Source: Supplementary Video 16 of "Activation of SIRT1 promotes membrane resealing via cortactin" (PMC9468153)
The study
The authors injure the plasma membrane of cultured cells and isolated mouse muscle fibres with a laser, film the response, and test what the deacetylase SIRT1, the compound resveratrol and the actin-binding protein cortactin do in it.

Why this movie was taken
It belongs to a set (Videos 13-16) on actin after injury when SIRT1 is inhibited by Ex527 or knocked down. From the order of the text, this should be a C2C12 mouse myoblast treated with Sirt1 siRNA for 48 h, with Video 15 as its control siRNA partner; the file carries no label, so the condition is inferred. Green is actin-GFP. Single panel, confocal, 100x objective. A 1 µm x 1 µm area at the cell edge was irradiated at 405 nm, 15 times over about 20 s. The general protocol is images every 5 s for 20 s before injury, images during or just after irradiation, then every 5 s for up to 4 min; the exact timing of these 35 frames is not given. The white box is not explained; it may mark the injury region. No clock or scale bar is seen in the supplied frames.

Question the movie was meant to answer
How does the actin-GFP signal at and around the injured edge behave over time in a cell with reduced SIRT1?

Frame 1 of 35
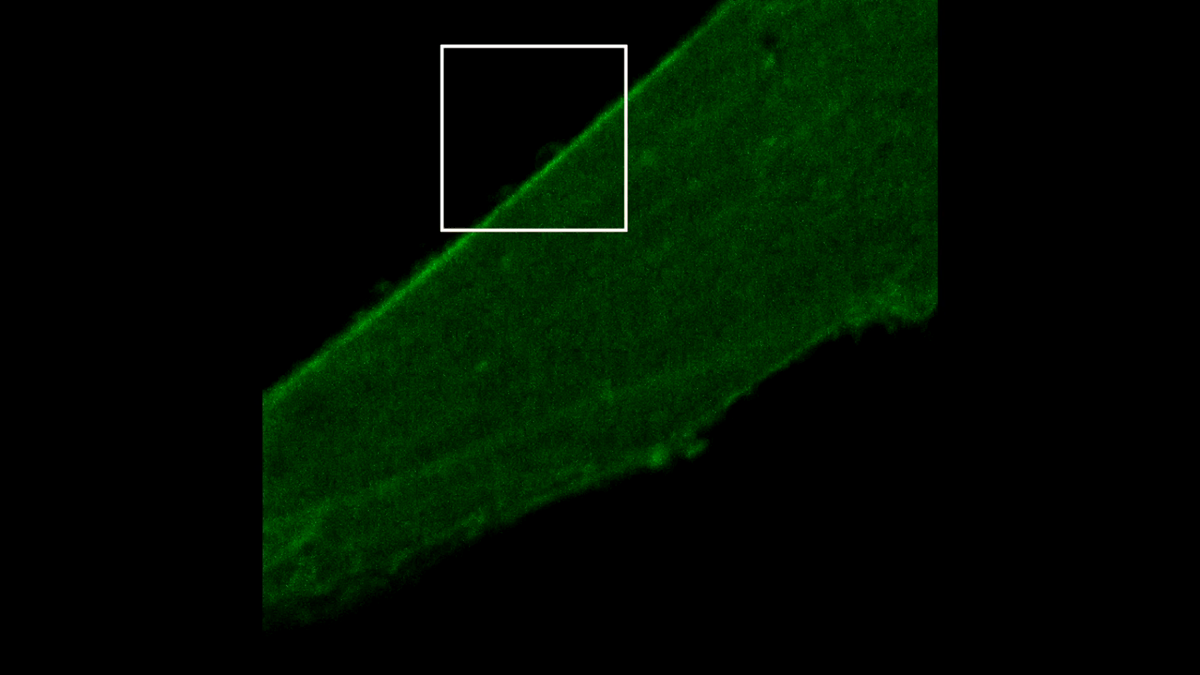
This is probably a C2C12 myoblast depleted of SIRT1, and its actin cytoskeleton is still intact, with no wound visible. Actin-GFP reports both filaments and unassembled subunits. The even haze through the cytoplasm is probably mostly the soluble pool plus fine meshwork, while the brightest structure is a continuous band along the straight edge crossed by the box. That band is probably a bundled, tensed cortical cable, since it runs smooth and taut. Faint, thin protrusions or small blebs sit just outside it, and the opposite margin is more irregular, with small actin-rich ruffles or knobs and fainter long fibres running parallel to the cell's axis.

In other cells, a membrane tear lets calcium in; cortical actin is cleared locally, which can let vesicles reach and patch the hole, and new filaments then assemble around the wound to rebuild the cortex. Cortactin binds filaments and stabilises Arp2/3-nucleated branches. SIRT1 can deacetylate cortactin, which in other work strengthens its filament binding. The experiment therefore asks whether a cell short of SIRT1 can still gather actin at the injured edge. The unbroken cable in the box is the baseline: a later gap would mean loss or disassembly, and local brightening would suggest recruitment or assembly.

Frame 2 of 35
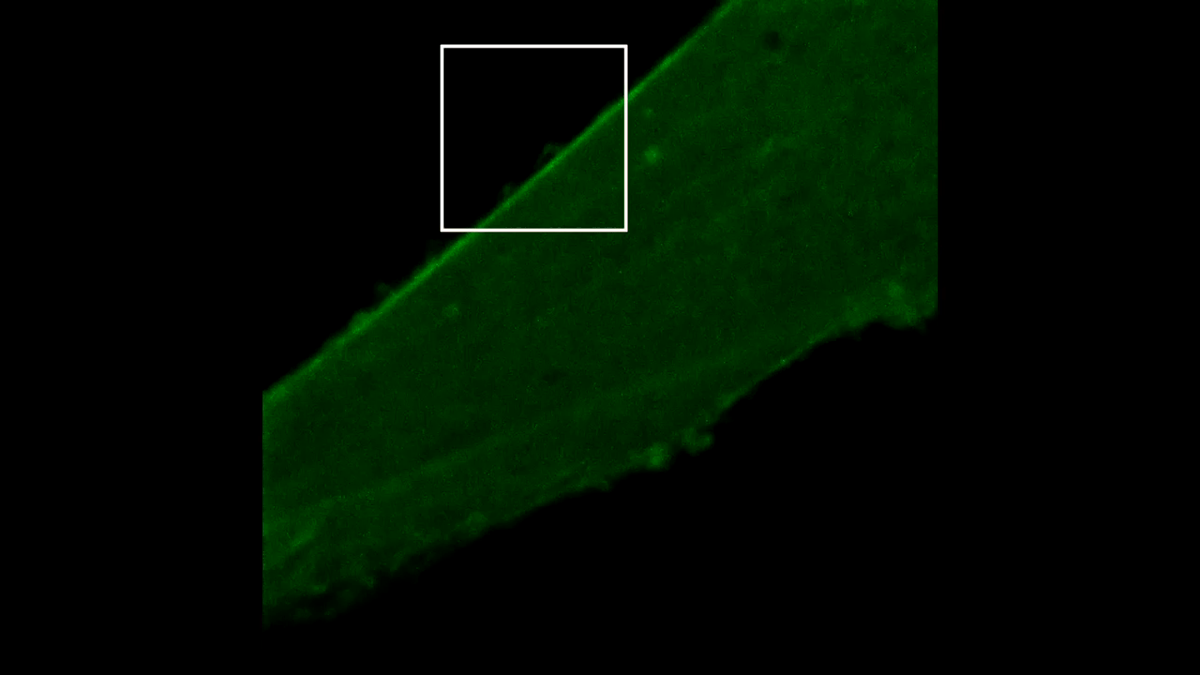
The cell still shows no sign of injury. The cortical cable runs unbroken through the box, with neither the gap that clearing would leave nor the local build-up expected from recruitment, so this still serves as baseline.

What does change is the finer actin around it. The small protrusions outside the cable have altered shape, the knobs on the opposite margin persist with new outlines but are already a little dimmer, and several cytoplasmic puncta have faded while others appear. One just inside the cell beside the box, only faint before, is now clear. These puncta may be short-lived actin patches on membrane or vesicles, though some could simply be drifting through the confocal plane. The contrast suggests a stable, bundled cable alongside small structures that remodel quickly, so actin turnover evidently continues in this probably SIRT1-depleted cell. The slightly darker, less grainy cytoplasm is probably an imaging or compression effect, not actin loss.

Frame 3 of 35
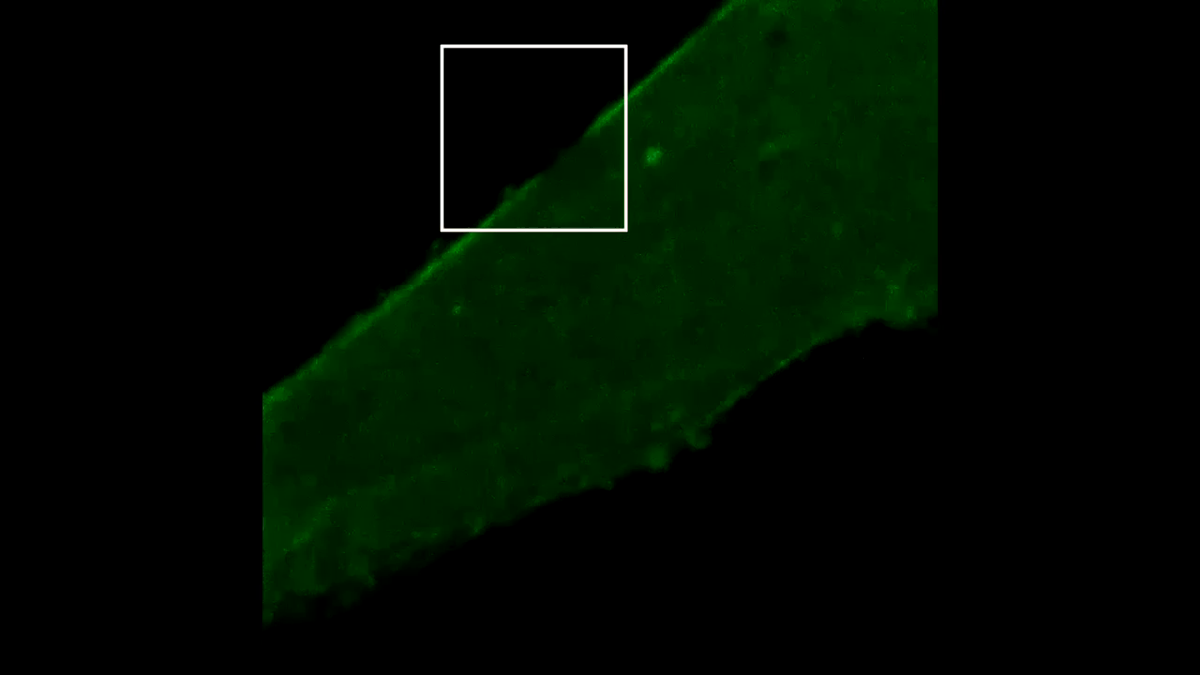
The cell has now very probably been injured: the cortical cable is interrupted inside the box, leaving a stretch of edge about two-fifths of the box's width with no concentrated actin-GFP, and its small outer protrusion is gone. Cytoplasm still reaches that edge, which looks slightly indented, so the cell has lost its cortical band there without collapsing. The 405 nm pulses could have destroyed filaments directly, or calcium entering through a tear could have driven severing and disassembly. Bleaching probably contributes too, because the cytoplasm just beneath the gap is also about a quarter dimmer than beside it. A bleached rim could exaggerate the indentation, and actin-GFP cannot show whether the membrane is open.

The whole cell has dimmed as well, by roughly 10 to 20% even far from the wound. Bleaching during the irradiation period, soluble actin leaking through a tear, or a focus shift could each do this.

The cable persists on both sides of the gap, still standing out from the cytoplasm about as strongly as before, and no actin has gathered at the gap yet. The punctum just inside the cell is brighter, but it was present before injury, so it is not clearly a repair response.

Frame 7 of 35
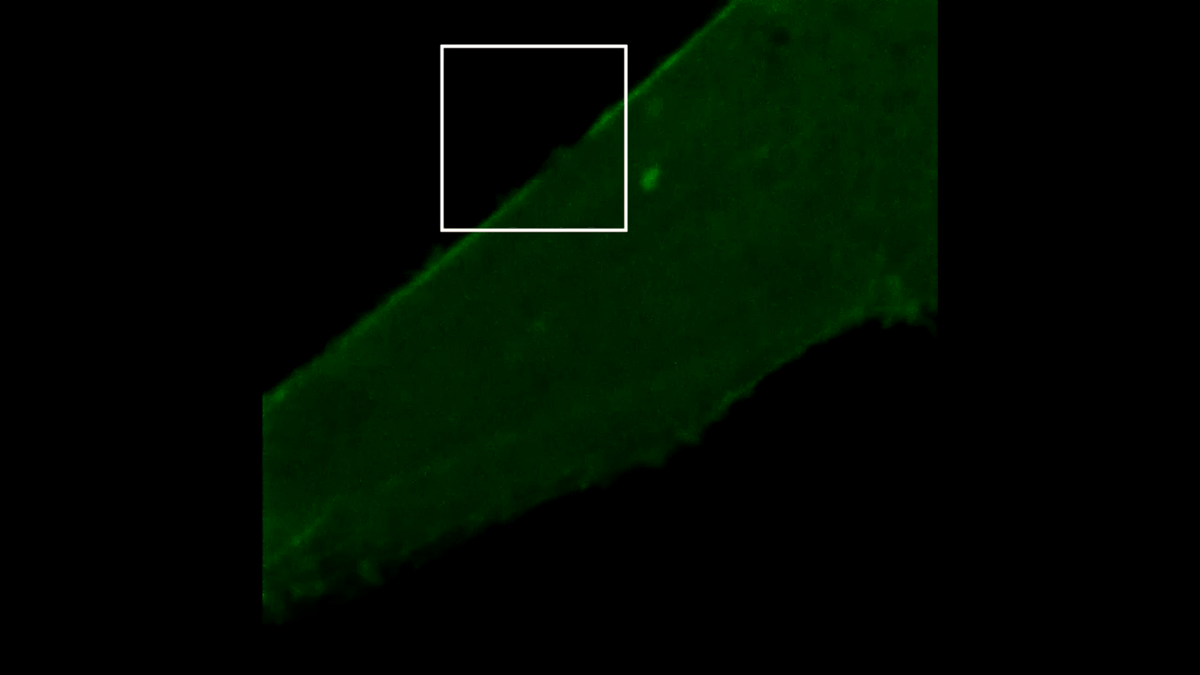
The cell has not rebuilt its cortical cable. The gap persists with little change in width, and no actin-rich cap or ring forms there. The edge itself recovers its line: the indentation partly fills by frame 4, and by frame 5 a low, dim bulge brings the edge level with its neighbours, after which it grows no further. Over the same frames the dim zone beneath the gap returns close to the level of the surrounding cytoplasm, so soluble actin-GFP has probably diffused in. Internal pressure may be pushing out membrane that lacks a cortex, like a small bleb, but part of the apparent filling could be bleached cytoplasm regaining signal. The cable does not regain signal with it, as expected if its filaments are gone, or if bleached filaments remain and exchange subunits slowly. None of this shows resealing.

The cut ends do not recoil appreciably, so the cable is probably anchored along its length or carries little tension.

Beside the wound, the bright punctum is replaced rather than moved: a second compact spot appears deeper in the cell at frame 4 while the first is still visible, and by frame 5 the first has faded to a faint tail. Assembly at one site and loss at the next would look like this; neither spot approaches the gap.

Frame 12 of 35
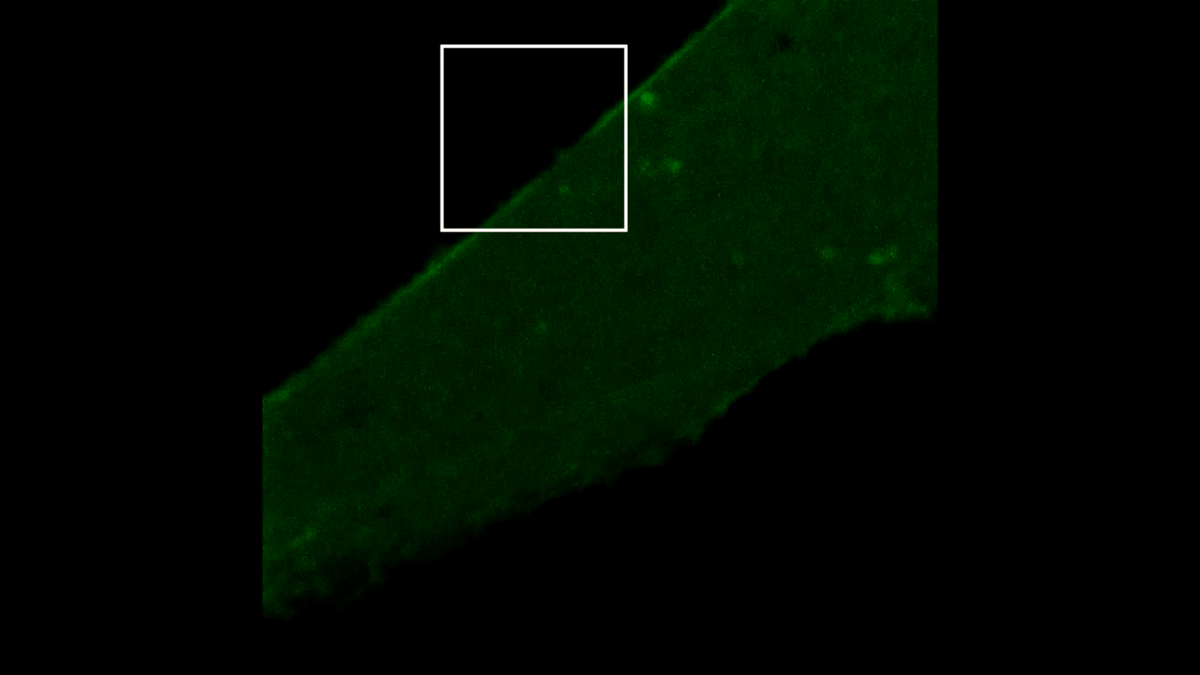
The cell still has not closed its cortical gap: the cut ends of the cable stay about where they were, and the low bulge between them remains dim, with no actin-rich cap.

Actin is instead gathering into discrete patches inside the cell. One patch, barely visible earlier, brightens in place beneath intact cable beside the wound from frame 9 and then persists. Three more appear toward the opposite margin around frame 9, and a small one emerges just under the gap by frame 12 from a diffuse patch seen a frame or two before. Brightening with little travel suggests local filament assembly, perhaps on vesicles or the membrane, though structures entering the confocal plane could look similar. The older punctum beside the wound stays bright until frame 9; at frame 10 a new spot lights up next to it, and the older one then fades. Actin there again passes from one site to a neighbouring one.

Similar puncta turned over before injury, and several now lie far from the wound. They could be ordinary turnover or a cell-wide response to calcium; only the small one under the gap is placed like local recruitment, and it is too new to judge.

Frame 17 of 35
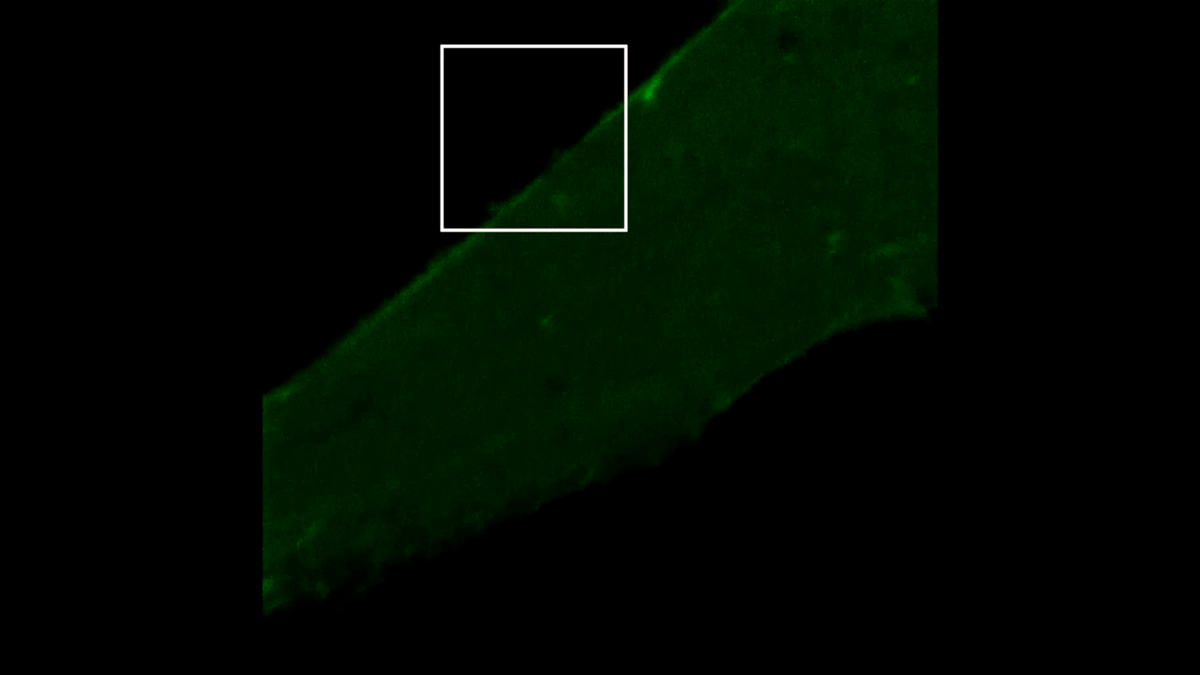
The cell is adding actin to the cortex beside the wound rather than across it. The patch under the intact cable brightens and, over frames 15 to 17, stretches along the edge until it is continuous with the cable. Its filaments may be elongating and becoming bundled into the cortex, or an actin-coated vesicle may be docking and flattening there; actin-GFP alone cannot separate these. This makes an unrelated cytoplasmic punctum less likely, but not a patch of ordinary cortical turnover. The gap itself stays dim, with at most a faint rim and no cap, so this off-centre build-up is not yet wound closure.

The deeper patches are short-lived. The pair inside the wound fades within a frame or two, and those near the opposite margin spread, elongate and dim, as expected if their filaments disassemble, though they could be leaving focus. The small patch under the gap also fades, and only a diffuse one appears slightly deeper, so it does not support sustained recruitment to the wound.

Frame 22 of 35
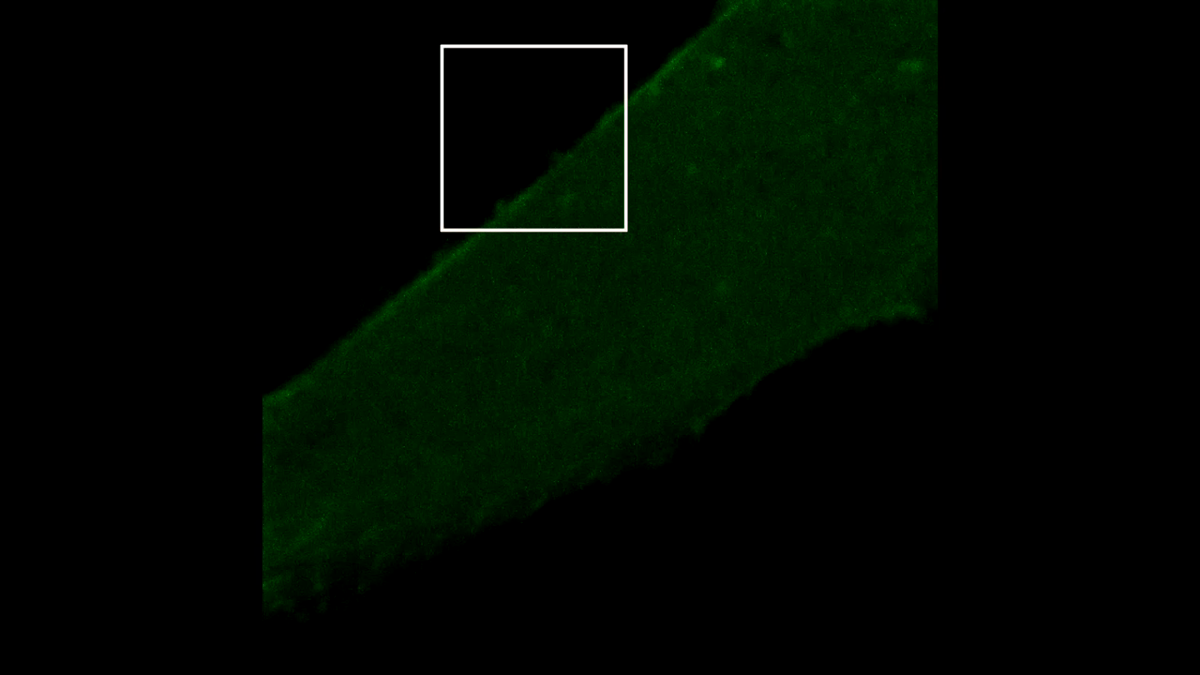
The cell dismantles the actin it had gathered beside the wound. The cortical patch that had merged with the cable starts to dim at frame 18, shortens from 19 and leaves only a trace by frame 22. The neighbouring cable stays crisp, so this is more likely filament disassembly than bleaching or lost focus. The build-up was therefore transient, not lasting reinforcement of the cortex.

Other patches follow the same cycle. One on the side of the cell toward the opposite margin appears abruptly at frame 19 and is nearly gone by 22; another, beneath intact cable farther from the wound, appears at 20, peaks at 21 and is dimming. Such brief lives in place suggest bursts of assembly, perhaps on endocytic or other vesicles, and resemble the turnover seen before injury. The diffuse patch under the gap lasts longer: it brightens to a peak at frame 20, then dims but is still there at 22, without reaching the edge.

The gap keeps only its faint rim and small protrusions. Patch assembly therefore still works in this probably SIRT1-depleted cell, but no lasting actin accumulates at the wound.

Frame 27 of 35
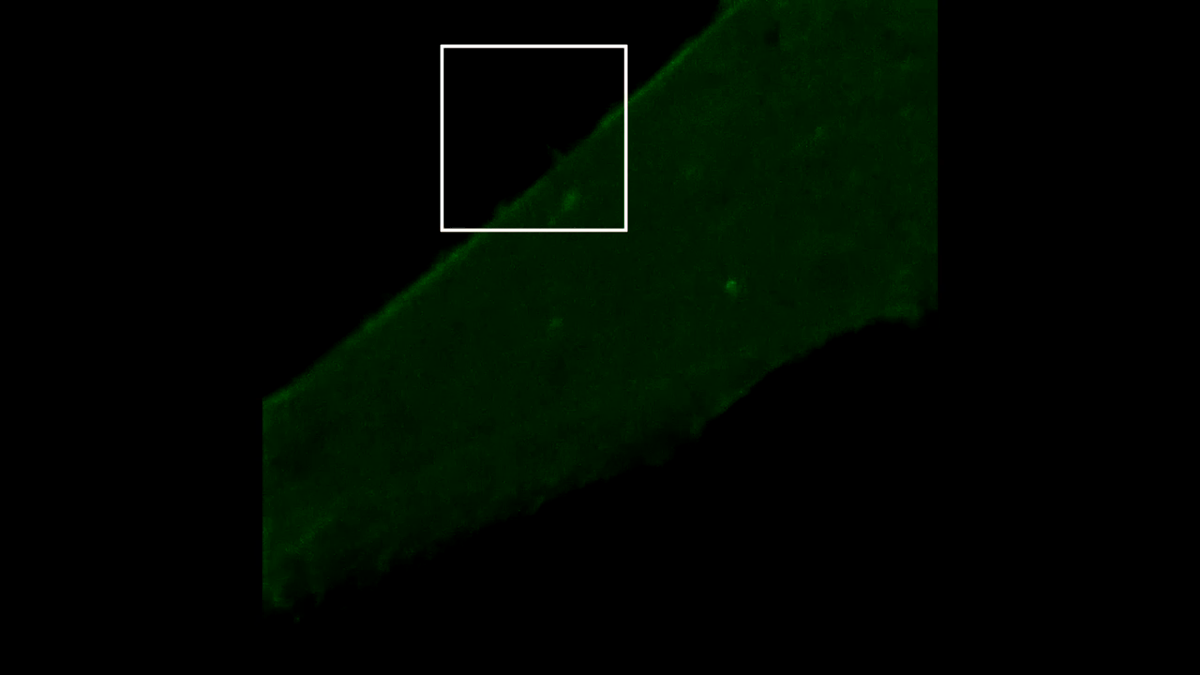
The cell is reassembling actin just beneath the gap, but not across it. The diffuse patch there becomes compact from frame 23, is brightest around 26, then elongates and dims slightly by 27. Staying at one depth while brightening suggests renewed filament assembly at a persistent site, perhaps on a vesicle or damaged membrane, although movement into focus could contribute. It is the most wound-localised build-up so far, but it remains separate from the edge.

Actin patches elsewhere behave in two ways. A small punctum in the central cytoplasm, present since soon after injury and faint at 22, is clear again from frame 24, so it is a long-lived structure rather than a burst. Farther from the wound, the region that lit up at frame 19 and then faded turns abruptly from a faint smudge into a bright spot at 27, as if a persistent site were assembling actin repeatedly. The older patch under distant cable is lost. Nearness to the gap therefore does not prove an injury response.

The cortical gap keeps only a faint rim and a slender, changing protrusion; no actin cap has formed.

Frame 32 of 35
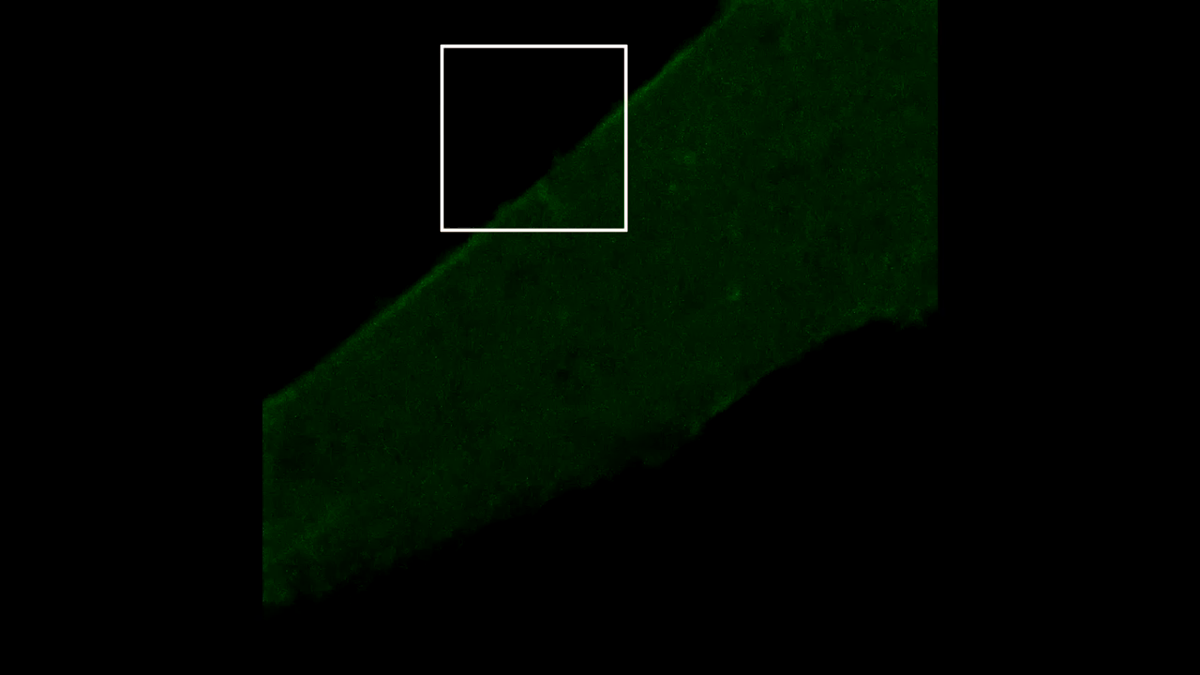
The cell now brings patch actin up to the wounded edge for the first time, but the actin does not stay concentrated there. At frame 28 a second, brighter patch appears beside the one beneath the gap, where only a speck was seen before, and the older patch is reduced to a faint tail by 29. The new patch then shifts outward, covering by frame 31 a bit over a quarter of the gap's length. It elongates into a streak that touches the edge at 31 to 32, beside one cut end of the cable rather than in the middle of the gap, and dims as it arrives. The steady direction could reflect an actin-coated vesicle approaching the damaged membrane and shedding its coat, or filaments assembling on the outer side while disassembling behind. Actin-GFP alone cannot separate these or show fusion.

Elsewhere, the bright distant patch broadens at 28, then shrinks and dims; the central punctum fades, and a faint patch deeper in the cell beside the wound becomes clearer from 30. Contact with the wound could therefore still be a chance outcome of ordinary turnover. The gap's rim remains faint, its slender protrusion has shortened, and no cap has formed.

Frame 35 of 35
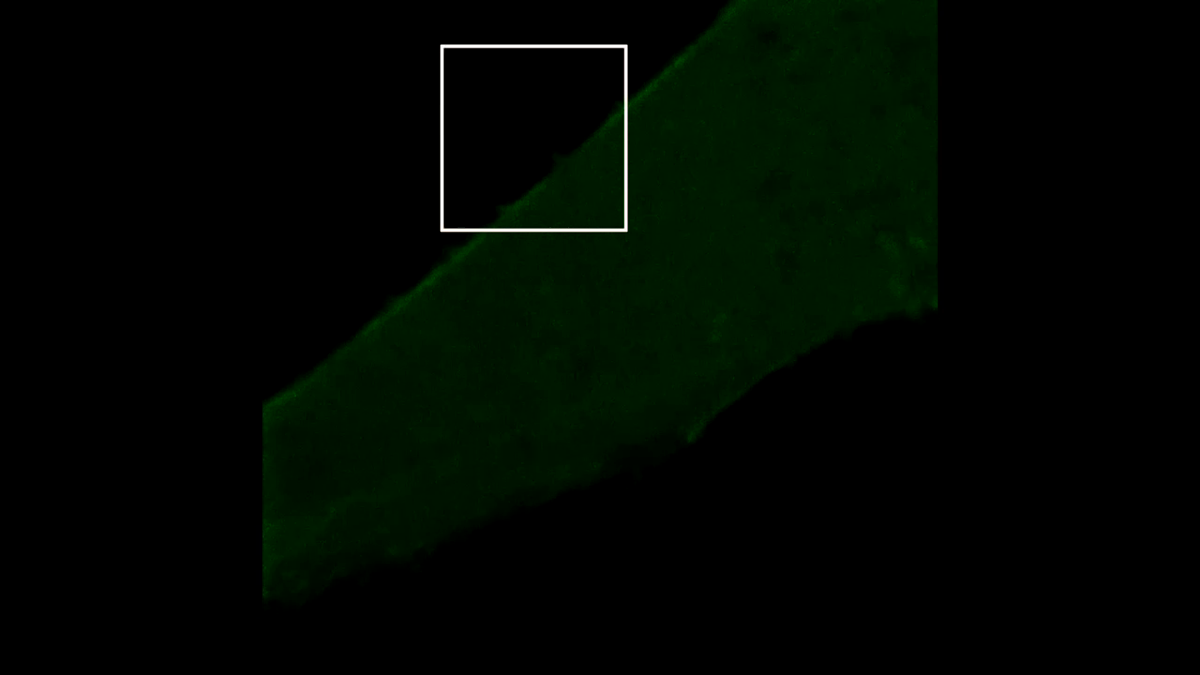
The cell loses the actin that had just reached its wounded edge. The streak shrinks to a dim spot against the edge at frame 33 and is no longer distinct by 34, so its filaments probably disassembled or dispersed into the cortex, although loss of focus is possible. Near the cut end on that side the thin rim looks slightly more continuous, which could be modest regrowth, but it has looked as strong before. Across the middle of the gap the rim now fades into the cytoplasm, so the little cortical actin that had returned there is not held.

Patch turnover continues elsewhere: the deeper patches seen at 32 fade, a knob on the opposite margin brightens at 33 to 34 then dims, and diffuse actin gathers near that margin, far from the wound. The last frame's smoother cytoplasm is probably compression.

The cell therefore ends the movie able to assemble actin, but without a lasting cap at the injury. That fits impaired recruitment with reduced SIRT1. The probable control cell also leaves most of its cable unrepaired over the same number of frames but keeps a distinct thin rim across its gap, so the difference between the two is one of degree. In earlier work, C2C12 cells given Sirt1 siRNA kept taking up dye after laser injury (PMC6594621), but actin-GFP cannot show whether this membrane resealed.

